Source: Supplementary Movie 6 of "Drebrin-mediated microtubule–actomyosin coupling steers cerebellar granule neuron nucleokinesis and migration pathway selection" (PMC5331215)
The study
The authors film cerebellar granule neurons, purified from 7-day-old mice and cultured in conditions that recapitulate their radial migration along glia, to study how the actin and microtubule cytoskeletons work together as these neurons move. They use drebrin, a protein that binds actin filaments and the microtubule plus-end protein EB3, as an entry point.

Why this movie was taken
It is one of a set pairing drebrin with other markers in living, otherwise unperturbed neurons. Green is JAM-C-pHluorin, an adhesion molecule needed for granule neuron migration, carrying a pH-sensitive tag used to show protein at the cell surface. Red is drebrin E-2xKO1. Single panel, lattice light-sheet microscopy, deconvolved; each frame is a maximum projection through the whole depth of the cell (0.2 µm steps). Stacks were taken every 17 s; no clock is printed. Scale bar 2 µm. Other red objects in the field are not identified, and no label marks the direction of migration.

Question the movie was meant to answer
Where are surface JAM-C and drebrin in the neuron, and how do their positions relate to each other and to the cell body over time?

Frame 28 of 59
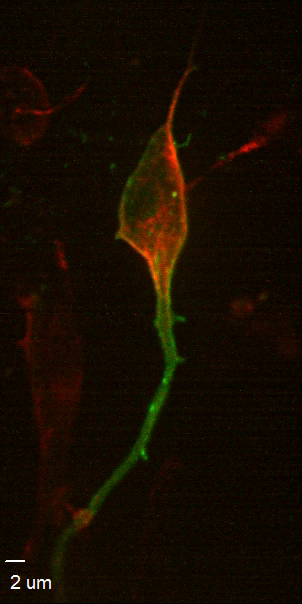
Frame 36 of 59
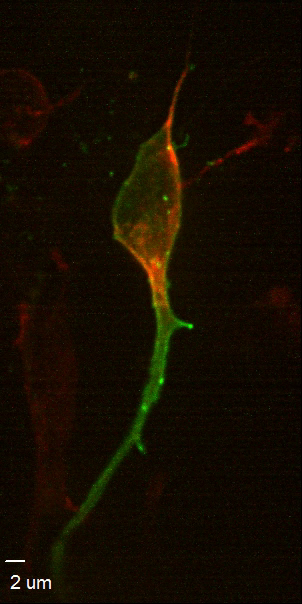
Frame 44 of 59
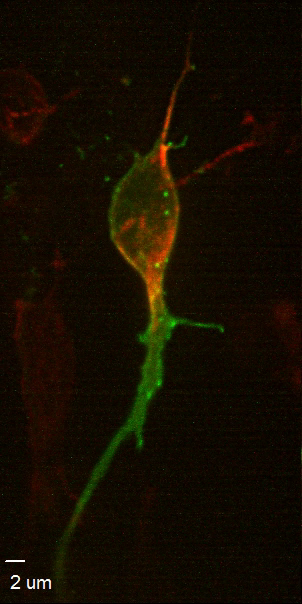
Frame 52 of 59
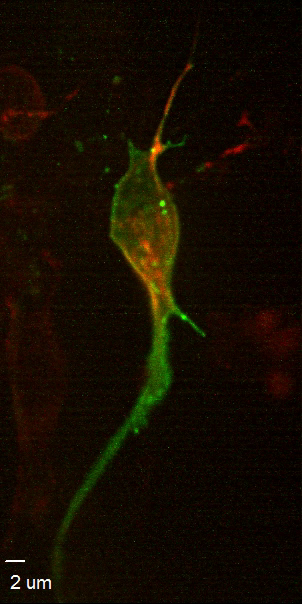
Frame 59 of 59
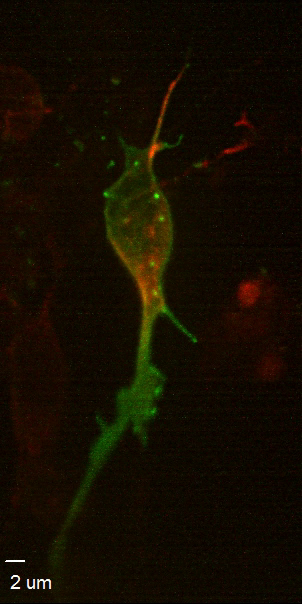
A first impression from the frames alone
JAM-C spot holds its place in the funnel for about 7 minutes while the soma moves over it. Seen: a JAM-C spot in the funnel keeps the same lengthwise position, to within a few tenths of a micrometre by eye, from about frame 34 to 59. It is faint around frames 49-50. During this time the funnel and soma base advance, so the spot passes from the neck into the soma base. A second spot in front of it also stays nearly in place from about frame 52. My notes treated these as repeated local overlaps with drebrin and missed that they are fixed. Known: soma movement past JAM-C adhesions has been described in these neurons. Inference: surface JAM-C adhesions may be built inside the drebrin/actin zone ahead of the soma, passed under it, and become the stationary spots later seen on the soma and at the rear. This would place adhesion birth in the drebrin domain, although bulk JAM-C lies outside it.

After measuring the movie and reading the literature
Adhesion spot stays put as soma arrives
In one crawling neuron, a dot of the adhesion molecule JAM-C appears just ahead of the cell body and stays fixed to the background for 7-9 minutes while the base of the cell body widens about 1.5 micrometres forward over it, as the same laboratory had already described for JAM-C in 2014.

What could not be tested comes first. This is one cell in one projected movie, with no depth, no acid quench and no adhesion or endosome marker, so calling the dot an adhesion is inference.

What is seen is clear. A JAM-C dot appears at frame 33 where the cell body narrows into the leading process and can be followed to the last frame. Its row is 263.1 at the start and 263.0 at the end, with 0.13 µm scatter, and its sideways drift matches an outside speck. The decisive test asks whether it rides with the soma: the slope of its position on the soma-front contour is 0.005 (-0.06 to 0.06; 24 frames), so it does not. A second dot nearer the neck is equally still in 8 of 8 frames.

Several measurements weaken the story. The soma base advances only 1.4-1.6 µm and its contour partly retreats near the end, so much of the passage is the funnel filling out. In frames 49-51 the dot is almost lost before returning to the same place; the site is continuous, the object may not be. Static positions also turn up in the membrane-label and actin-label movies under the same detector, so stillness alone does not mark an adhesion, though bright membrane-label dots in the soma wander by eye.

The surround is drebrin-rich, about four times the distal process, but the dot is not a clear drebrin punctum. Appearance inside the drebrin zone is therefore supported for this dot. Conversion of such dots into the soma and rear dots is not: neither funnel dot was followed that far, and the rear and bright soma dots were present from frames 1-2. The rear dot was fixed for 50 frames and then moved forward, a single event of unknown cause.

The source paper already places a subset of JAM-C puncta in the drebrin-rich proximal process and suggests substrate contact; Fig. 2d shows this cell, with stamps implying 21 s per frame, not 17 s. The same laboratory's 2014 paper reports JAM-C adhesions forming in the actin-rich base of the leading process, with the soma sliding past them. What is left is a finer track of one dot: a good example of a known behaviour.

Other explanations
1) Static endosome or other JAM-C organelle parked at the soma/process junction: for, round, small, brightness fluctuates; against, fixed to the field and not to the soma, and pHluorin should be quenched in acid compartments. Not excluded; about 0.2. 2) Different spots replacing one another at a fixed site: for, frames 49-51, and JAM-C fluorescence in the proximal process recovers with a half-time of about 2 s after bleaching (2014 paper); it bears on identity and would still be a fixed site; about 0.2, not exclusive. 3) Row or codec artefact: for, in-cell green row gain is 3-5% high at rows 261-265 in frames 36-59, partly the spot itself, and red is 4.6% high at row 261; against, no such red excess at rows 262-265, the spot follows field drift in x, no row-mod-8 pinning; about 0.03. 4) The soma base only fills out and does not translocate: for, late retreat of the contour; against, the widest row moves forward and the rear narrows; about 0.25 as the whole of the apparent advance.

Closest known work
PMC4289176 (Neural Dev 2014; passages opened), nearest: JAM-C-pHluorin in migrating granule neurons. Same: adhesions form in the actin-rich base of the leading process before somal movement, the soma slides past them, and they coalesce in the soma or trailing process. Differs: actin probes rather than drebrin, 5 min between images in its Movie 21. Left as new: only a finer track of 1 spot with drebrin as the second label. PMC5331215 (source; passages opened): subset of JAM-C in the drebrin zone, no tracking. PMC3062553 (passages opened): clathrin and active integrin beta1 colocalise in the dilation of migrating neurons; different receptor, immunostained cells. PMC12350915 and PMC11469462: search openings only.

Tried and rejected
Whole-patch debris correlation for drift gave weak, unstable matches, and of five single specks only one was clean in y (SD 0.46 px; the others 1.2-2.5 px), so field drift rests mainly on one speck. First interior kymograph uninformative. A faint band at rows 266-268 in frames 1-19 lies on the neck edge and was not counted. Fixed-row artefact tested and rejected. The first run of the static detector never covered frames 36-59, so it lacked a positive control; rerun in a check. Mask-based centroids and some widths were contaminated by neighbours, so green-only contours were used.

